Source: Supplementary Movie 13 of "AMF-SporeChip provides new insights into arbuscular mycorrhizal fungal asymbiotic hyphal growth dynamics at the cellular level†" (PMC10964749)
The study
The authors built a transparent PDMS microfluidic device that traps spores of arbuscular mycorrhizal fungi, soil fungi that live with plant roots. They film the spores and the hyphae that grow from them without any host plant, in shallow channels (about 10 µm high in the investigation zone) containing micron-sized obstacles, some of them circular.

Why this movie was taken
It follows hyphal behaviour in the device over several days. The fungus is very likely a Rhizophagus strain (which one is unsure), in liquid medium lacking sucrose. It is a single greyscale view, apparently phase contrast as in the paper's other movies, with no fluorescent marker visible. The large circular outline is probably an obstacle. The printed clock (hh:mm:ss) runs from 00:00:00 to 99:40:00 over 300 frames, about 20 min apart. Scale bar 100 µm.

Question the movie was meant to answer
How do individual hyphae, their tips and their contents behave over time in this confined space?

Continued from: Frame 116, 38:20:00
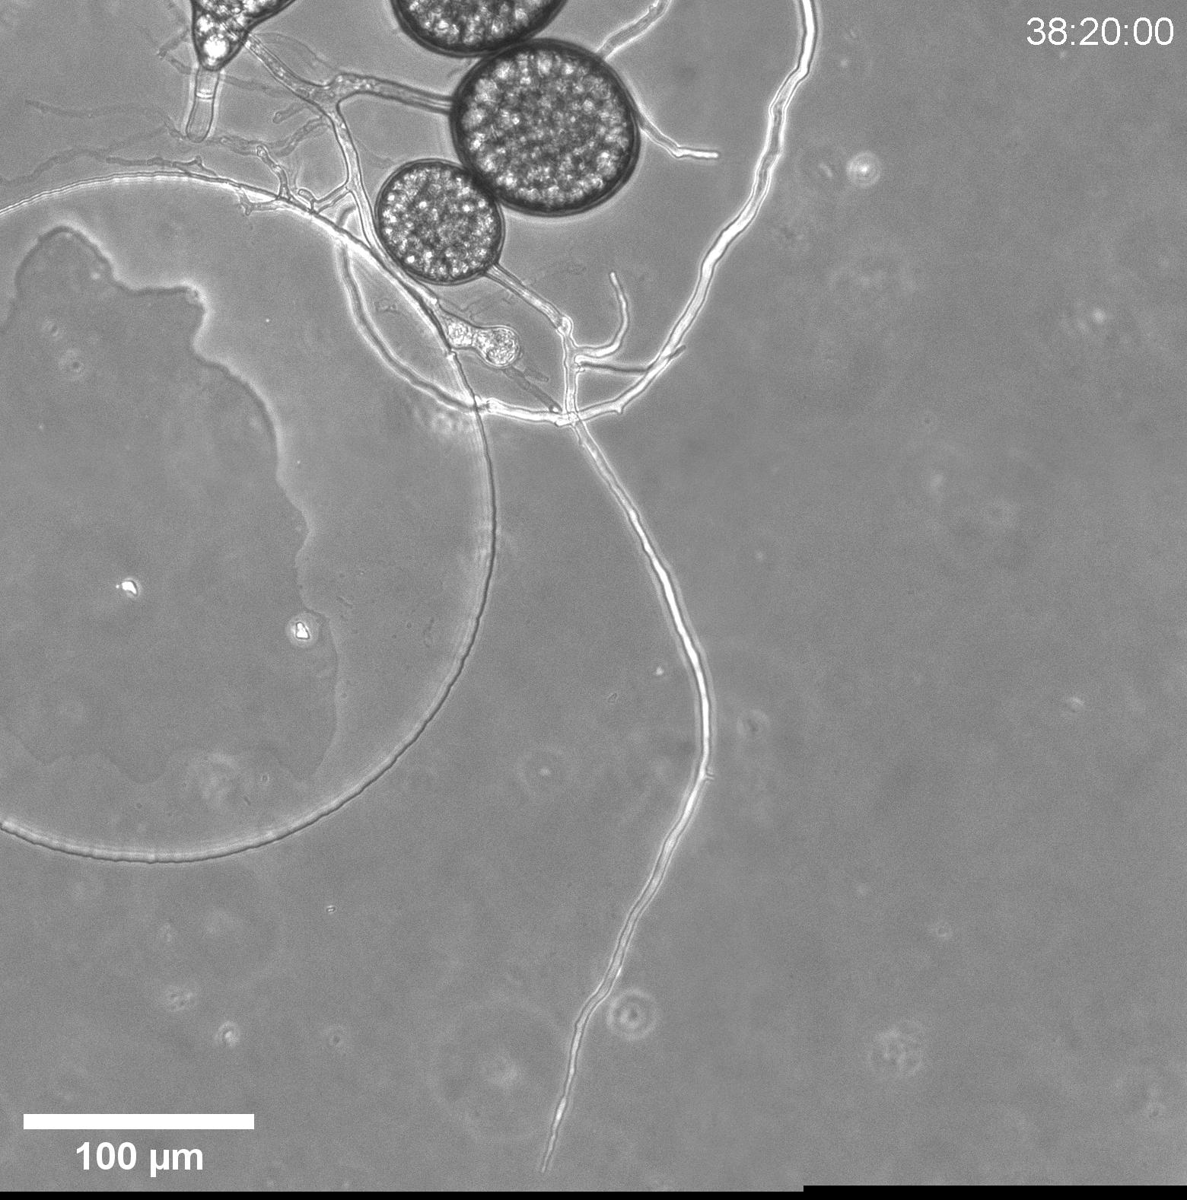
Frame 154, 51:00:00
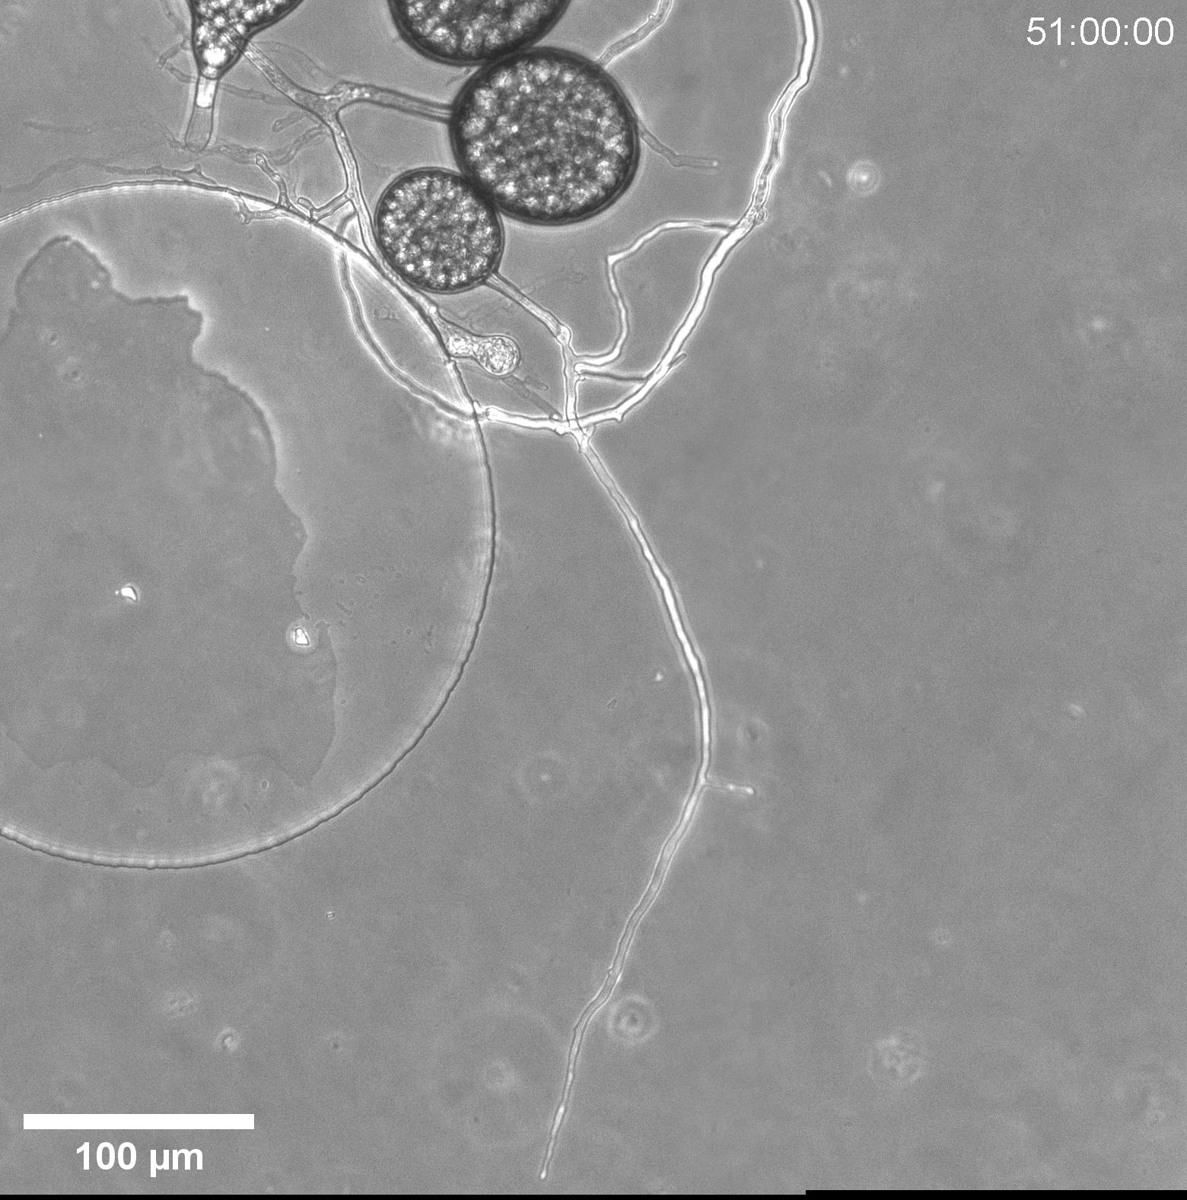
The system leaves its pause by growing from branches while its original apex stays stalled. The spore-facing branch first refills its emptied end, its contents advancing about 13 µm between 39:40 and 42:20. From 43:00 it turns sharply away from the spores and extends at about 0.17 µm per minute until it meets the thicker hypha near 48:40. A second branch leaves the germ tube's distal bend by 39:40 and gains only about 20 µm. A resting state therefore fits better than irreversible arrest.

Within 40 minutes of contact the thicker hypha turns granular there, and a small rounded bulge appears on its far side. The branch has probably crossed and stalled at the far edge; fusion is possible, but no exchange of contents is visible.

The partly visible spore with a funnel-shaped base also stirs: a bright droplet enters its pale stalk at 47:40, and by 49:00 bright contents fill it down to a cross-wall present since the start. This is probably cytoplasm and lipid moving out before germination.

The thin hypha beside the larger spore turns pale, probably because its cytoplasm withdrew or degenerated. The swelling's contents keep shifting within its fixed wall.

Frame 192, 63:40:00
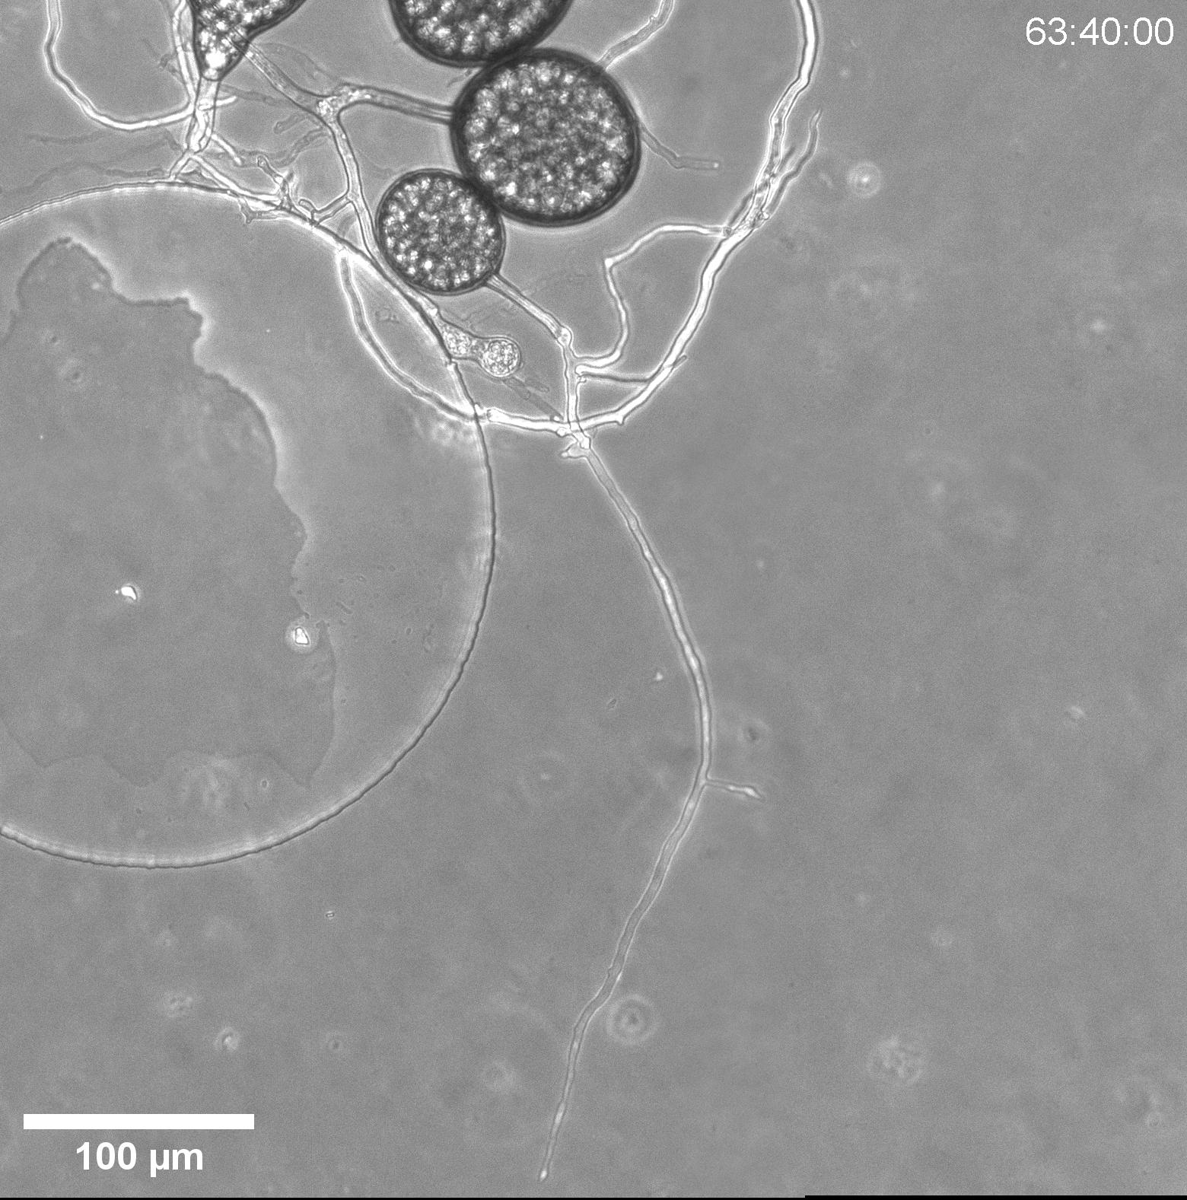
A second spore germinates: the partly visible one with a funnel-shaped base, more than 40 h after the smaller spore. A bright finger of contents breaks through its stalk's cross-wall by 53:40, runs down the empty part to the end by 55:20–55:40, and emerges at 56:20; a side branch bursts out near the cross-wall at 56:40. That branch extends away from the cluster at roughly 0.3 µm per minute and leaves the view, another climbs beside the spore, and others follow the old mycelium toward the obstacle's rim. In other work, *R. irregularis* also reseals and regrows through septa with several disorganised tips (PMC7989550). The different lags suggest each spore leaves dormancy independently.

The first germ tube's apex gains nothing, its outer side branch adds only about 5 µm, and its middle stretch turns paler. Cytoplasm has probably withdrawn toward the base, where small knobby branches form at the crossing.

At the thicker hypha, the far-side bulge lengthens from 54:00 into a hypha about 45 µm long, and from 54:40 another grows along the near side. The spore-facing branch probably crossed and branched at the contact, though new branches of the thicker hypha are possible.

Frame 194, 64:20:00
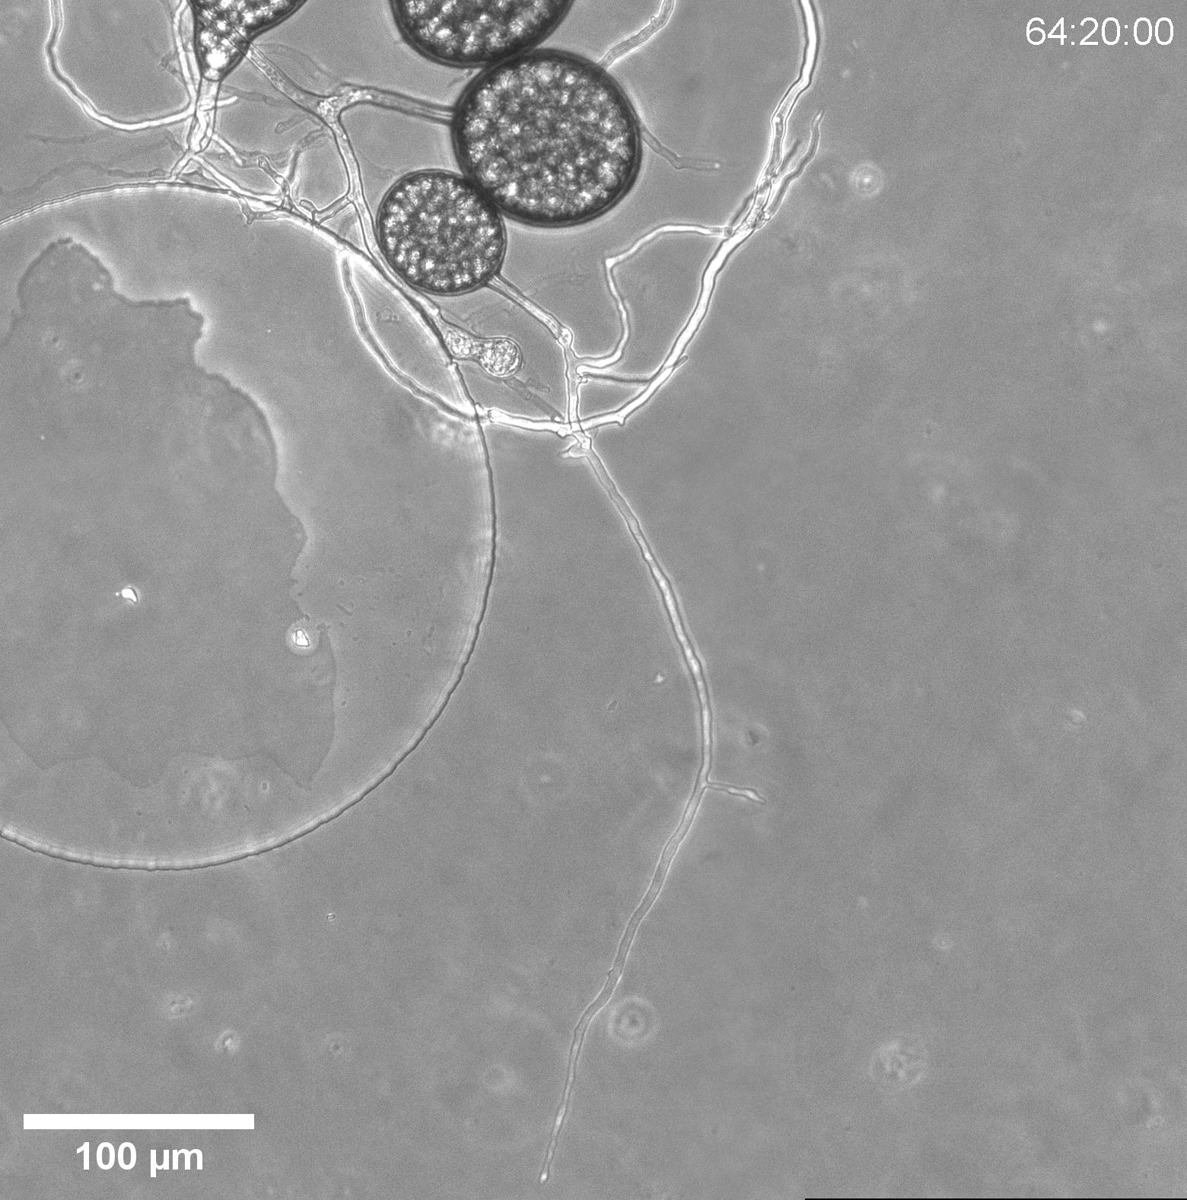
Growth now centres on the second spore's side of the cluster. Among the fine branches near the obstacle's rim, a short side branch rises into the space beside the larger spore's old hypha, gaining about 9–10 µm in 40 minutes. That is about 0.2–0.25 µm per minute, close to the pace of the earlier branch there, so the second spore is probably still supplying vesicles to several tips. Its origin is hidden in the tangle, and regrowth from old mycelium remains possible.

The first spore's system is mostly resting. Its apex, outer side branch, spore-facing branch and basal knobs stay within about 1–2 µm, as does the longer hypha beyond the thicker one. One exception creeps on: a second strand, probably the one from the near side of the contact, has emerged past the thicker hypha and gains about 3 µm. The two spores' tips therefore differ in pace in shared medium, which favours internal control over a common environmental stop.

The granular swelling's contents shift again inside the unchanged wall.

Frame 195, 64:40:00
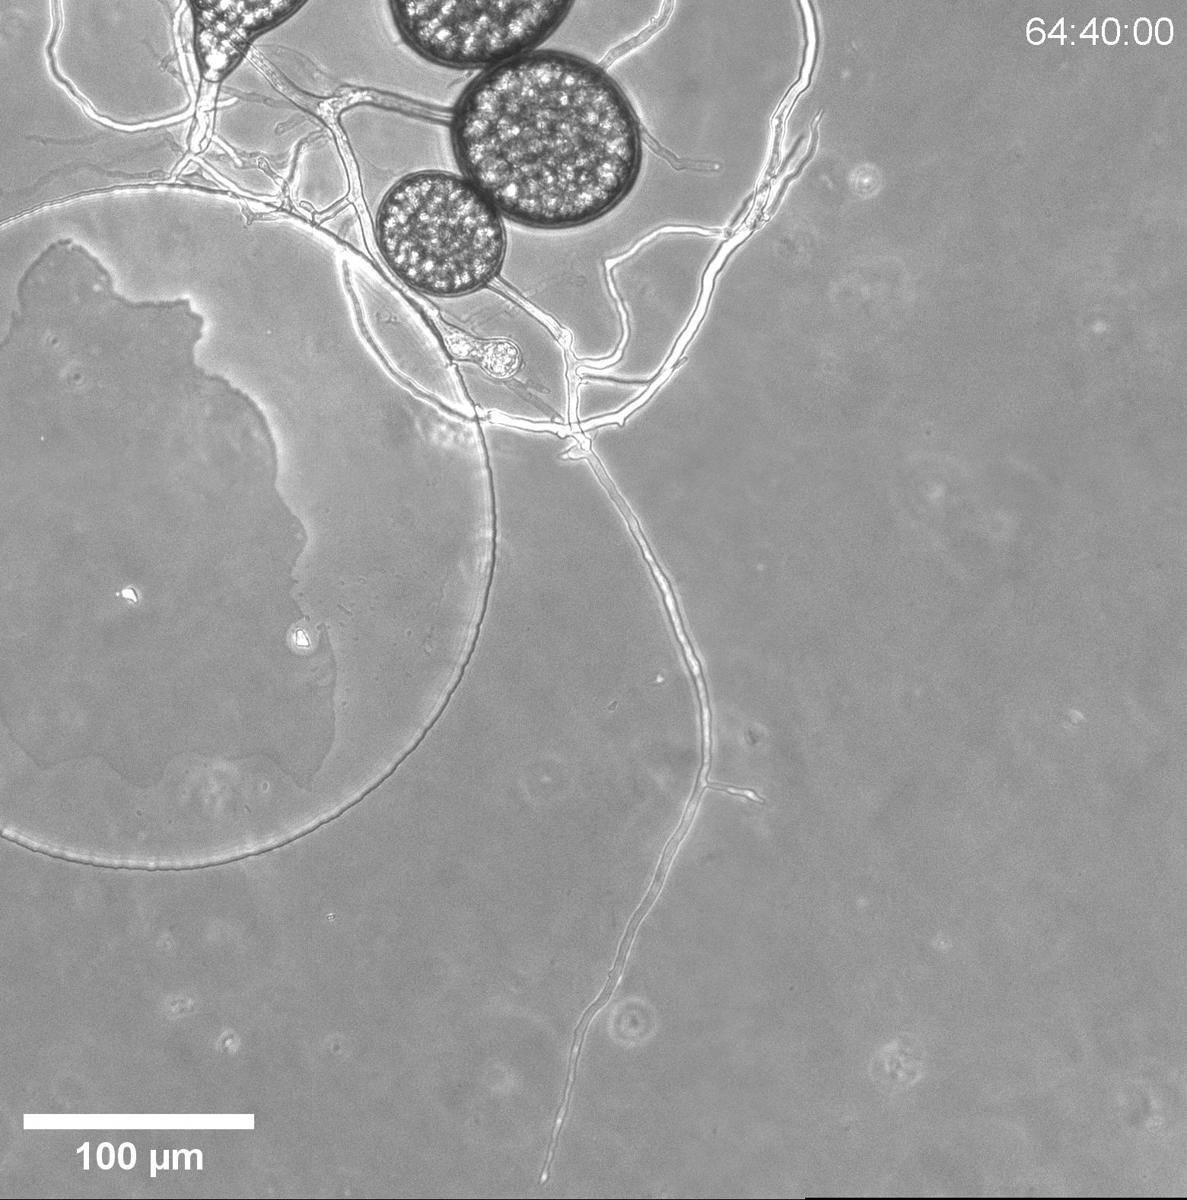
The second spore's side is still growing over these 20 minutes. The short branch rising toward the larger spore's old hypha gains about 6 µm, roughly 0.3 µm per minute, and begins to bend along a thin remnant of the old mycelium. Its tip keeps its pace as it reaches this wall, so contact guidance along the remnant is more likely than arrest by it. It looks dark and soft-edged, probably because it grows at another depth in the channel.

The first spore's system stays almost at rest: its apex, outer side branch, spore-facing branch and basal knobs hold their positions to within about 1 µm. Only the second strand beside the thicker hypha adds about 2 µm and approaches the longer hypha growing there. Quiet and active tips therefore still coexist in the same medium and even in one branch system, which favours local control of tip growth.

The granular swelling keeps both masses inside its fixed wall. Both fully visible spores remain full, with only slight texture changes inside them.

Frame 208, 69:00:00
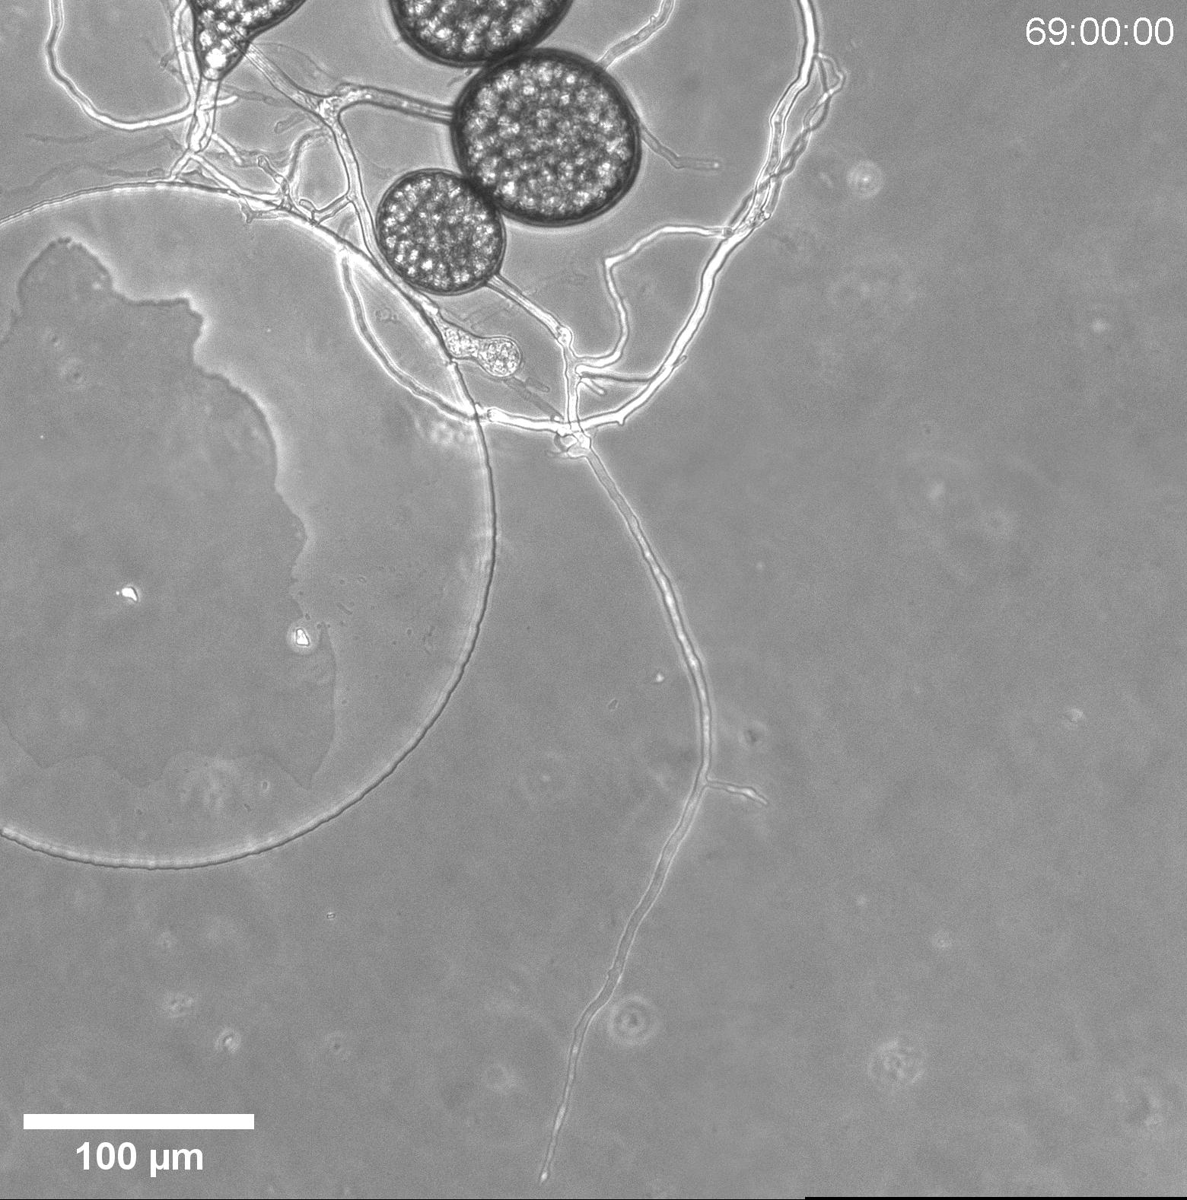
The first spore's system leaves its rest, but only at selected branches. A short new branch emerges close to the stalk, beside the first side branches, clear by 66:40 and roughly 10 µm long at 69:00. The longer hypha beyond the thicker one restarts by 65:00, gains about 30 µm, hooks back and touches the thicker hypha by 67:40. The second strand grows faster, winds around it and reaches the same stretch of thicker hypha by 69:00. Two hyphae thus twist together and converge on one target, which suggests attraction or contact guidance and could precede fusion; no transfer of contents is visible.

The original apex stays fixed and the outer side branch adds at most 1–2 µm, while the tube just beyond the crossing stays pale. Cytoplasm and vesicles are probably being kept for the proximal branches, so arrest looks local rather than spore-wide.

On the second spore's side, the rising branch follows the old remnant to the larger spore's old hypha and stops there by about 65:20. The swelling's contents spread back into its waist while its wall stays put, again favouring living, mobile protoplasm. Both visible spores remain full.

